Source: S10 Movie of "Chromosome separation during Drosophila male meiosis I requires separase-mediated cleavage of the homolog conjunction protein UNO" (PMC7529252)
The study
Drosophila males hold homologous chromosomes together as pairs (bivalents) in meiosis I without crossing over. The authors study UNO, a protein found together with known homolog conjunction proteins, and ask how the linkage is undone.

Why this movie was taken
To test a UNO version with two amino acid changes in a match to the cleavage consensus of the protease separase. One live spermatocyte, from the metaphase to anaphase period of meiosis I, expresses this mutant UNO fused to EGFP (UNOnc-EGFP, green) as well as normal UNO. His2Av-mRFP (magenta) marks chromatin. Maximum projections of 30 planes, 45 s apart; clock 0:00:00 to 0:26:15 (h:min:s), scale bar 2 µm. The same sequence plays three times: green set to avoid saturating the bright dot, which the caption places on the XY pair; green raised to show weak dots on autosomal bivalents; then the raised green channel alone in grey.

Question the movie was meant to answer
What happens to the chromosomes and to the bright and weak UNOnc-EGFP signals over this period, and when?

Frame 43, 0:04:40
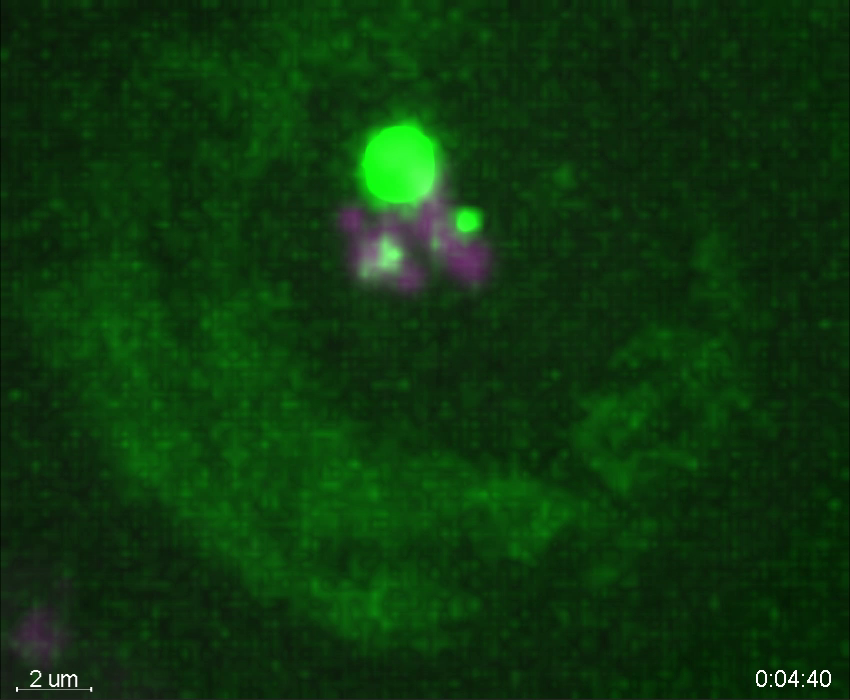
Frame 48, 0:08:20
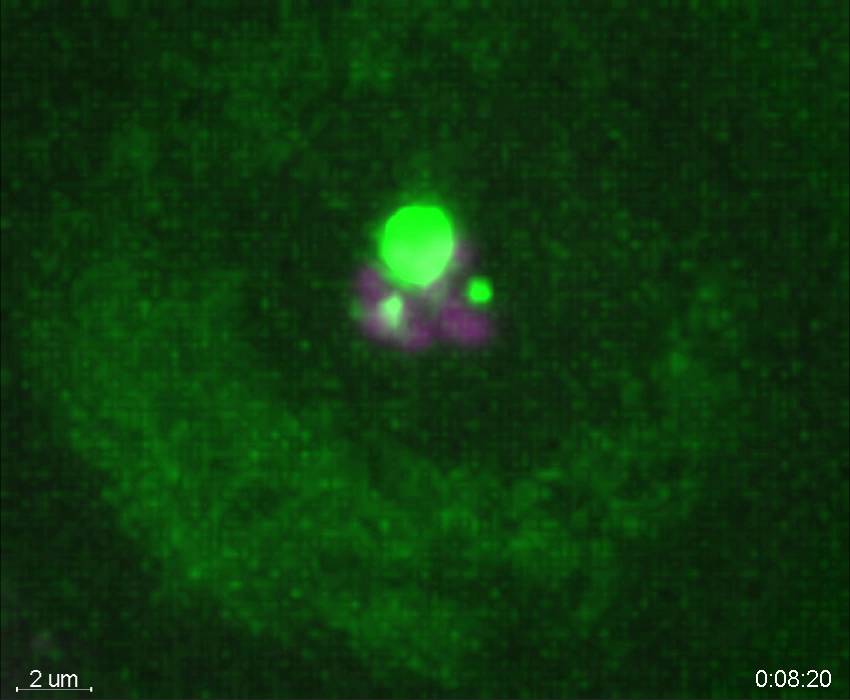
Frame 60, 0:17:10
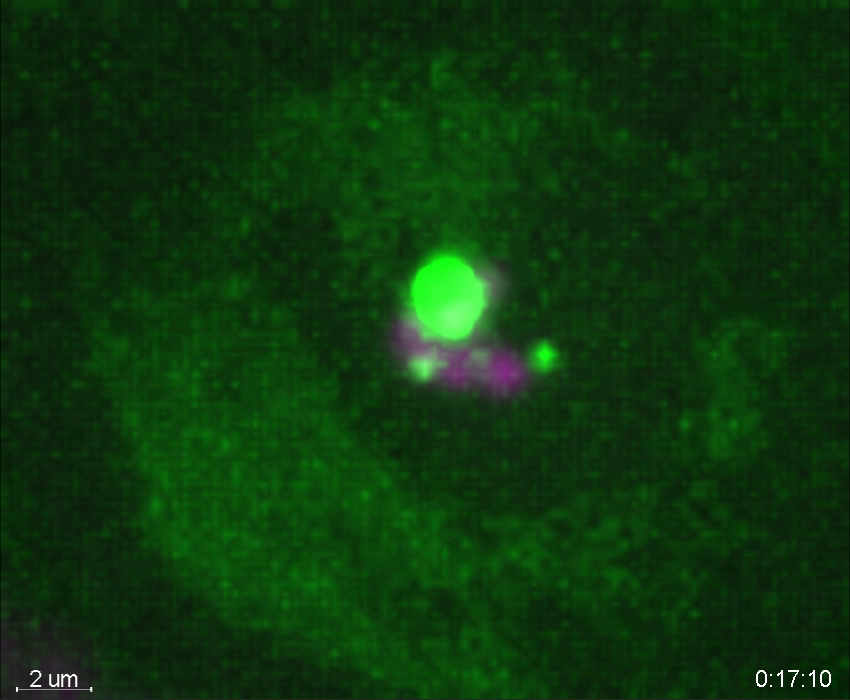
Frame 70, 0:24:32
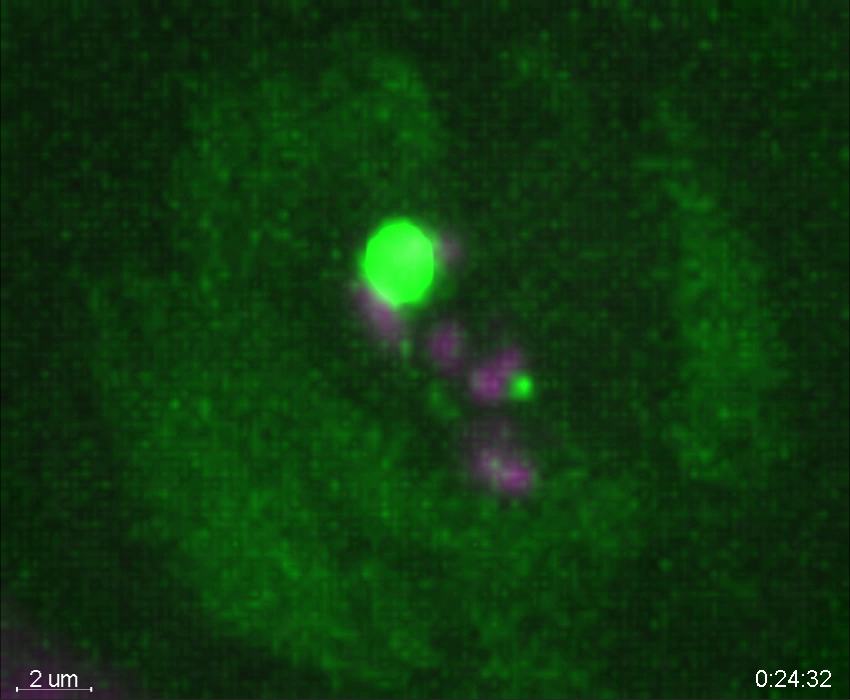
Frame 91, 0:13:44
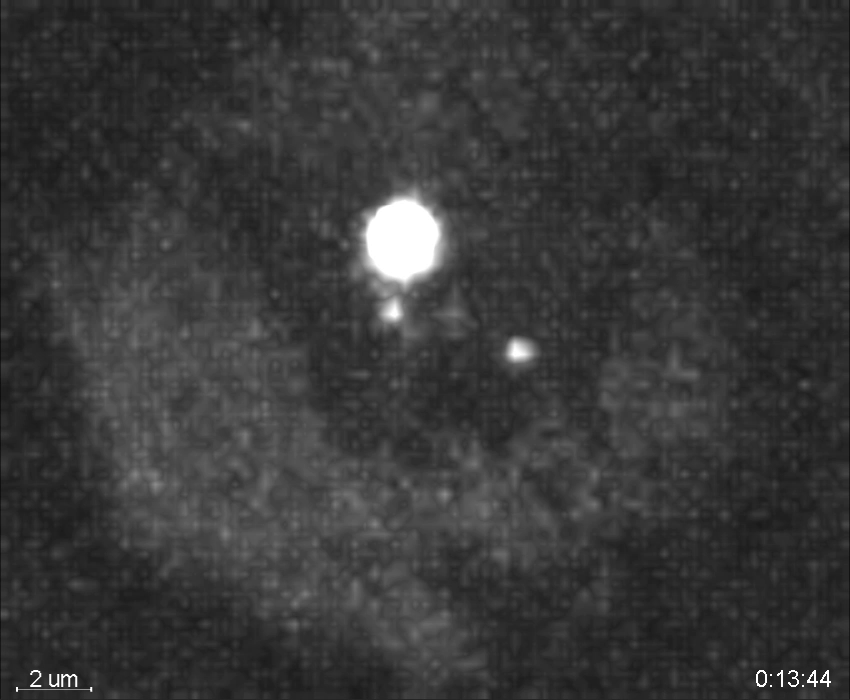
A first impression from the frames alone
A second bright UNOnc body rides at a chromatin tip, outside the dense chromatin. Seen: a compact body, brighter than the autosomal dots, emerges near XY at about 0:03:55. It then stays just beyond the end of the chromatin arm, following its extension and recoil (about 2 to 4 and back to 3 µm from XY), and remains beside one clump in anaphase. It has little His2Av of its own, and its position does not match the small presumed fourth-chromosome body. This is an odd place for a homolog link, since links should lie between homologs. Inference: it may be a UNO assembly attached near a kinetochore or chromosome end, XY or rDNA-derived conjunction material shed earlier, or an overexpression aggregate caught on spindle fibres.

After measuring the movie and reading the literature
Small bright UNO dot is the fourth chromosome
The small green dot riding just outside the main chromosome mass is real, but the authors' own figure of this same cell labels it as belonging to the tiny fourth chromosome pair, which carries too little histone marker to stand out in magenta.

What cannot be tested here comes first: this movie has no chr 4 or centromere marker and no z data, so the identity of the body rests on the authors' label in one cell.

The first reader saw a small bright UNOnc-EGFP body beyond the end of the chromatin and thought this odd for a homolog link. The body is real. It parts from the XY dot's glare at frames 42 and 78 and is the strongest non-XY peak in 28 of 28 grey frames 79-106. It reaches the display ceiling in 27 of 28, so its true brightness is unknown. Its distance from XY rises from 2.35 to 4.34 um, falls back to about 3 um, and reaches 4.9 um in anaphase, as the reader said. It stays within 0.9 um of dense chromatin.

The interpretation as an oddity does not hold. The paper states that the tiny chr 4 pair usually lies with the sex chromosomes and has so little His2Av-mRFP that only its centromere signals reveal it. A chr 4 dot should therefore come from beside XY and be almost free of magenta. Fig 7E uses stills of this very cell, and its arrowheads, described as the chr 4 bivalent, mark this body in 11 of 12 stills. S7C Fig shows chr 4 centromeres outside the dense chromatin in one cell.

Repeat evidence is thin. In S3, one cell with wild-type UNO-EGFP, a separate small dot leaves XY and is later seen beside or beyond the chromatin, which speaks against an aggregate peculiar to the uncleavable protein. That it is chr 4 is inferred. S9 has a comparable dot of uncertain origin. S7 and S8 gave no match, and S6 is too dim. So 1 of 5 opened movies repeats it clearly.

The passages read do not discuss how the chr 4 link resolves with UNOnc present. The body is still single at frame 105. I first read frame 107 as a doubling, but its two foci (55 and 47) barely exceed background peaks (up to 48), so splitting is not shown. In S9 a lone dot lies towards one pole in 20 of 20 sampled frames 312-350, but it may be a large-autosome dot. Chr 4 nondisjunction is thus a possibility, not a finding.

Conclusion: a true observation, already labelled in Fig 7E. Chr 4 about 90% likely; mechanism and segregation outcome untested; novelty low.

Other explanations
Kinetochore or chromosome-end assembly on a large autosome (about 4%): for, it stays near an arm tip; against, Fig 7E labels it chr 4. Material shed from XY/rDNA (about 3%): for, it emerges beside XY, and the bright dot has a bump at frame 39; against, chr 4 normally sits with XY. XY area stays about 4,600-5,300 px, but the dot is saturated so a small loss could not be seen. Overexpression or uncleavable aggregate (about 3%): for, bam-GAL4 driven expression; against, it stays within 0.9 um of chromatin, and S3 has a similar dot with wild-type UNO-EGFP. Noise or compression: under 1%; 28 of 28 frames and both raised-gain repeats. The reader's point that the body does not match the small magenta 'fourth chromosome': knobs with clear His2Av exist, but the paper says chr 4 is hardly visible in this marker, so those knobs are more likely parts of large bivalents (inferred, untested).

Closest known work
Nearest: PMC7529252 (opened; the source). Same cell, same body, labelled chr 4; nothing is left as new about the body's identity. PMC5957430 (opened, passages): tracks chr 4 kinetochores in male meiosis I and calls chr 4 identification unproblematic; kinetochore markers, not UNO. PMC9612826 (opened, one passage): autosomal conjunction proteins at restricted dot-like sites; that passage does not address chr 4. PMC9767379, PMC9359577, PMC6538143 (opened, searched for chr 4 terms, no match).

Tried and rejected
Checks failed on window-edge errors and a check gave no output; a check is the working track. Red at the dot versus red further out cannot separate own His2Av from a chromatin edge (25 of 28, 3 against). The frame-107 splitting was re-measured and downgraded: foci of 55 and 47 against background peaks up to 48. S7 and S8 were re-examined in the grey repeats: small dots exist, none could be assigned to chr 4. S6 too dim to test.

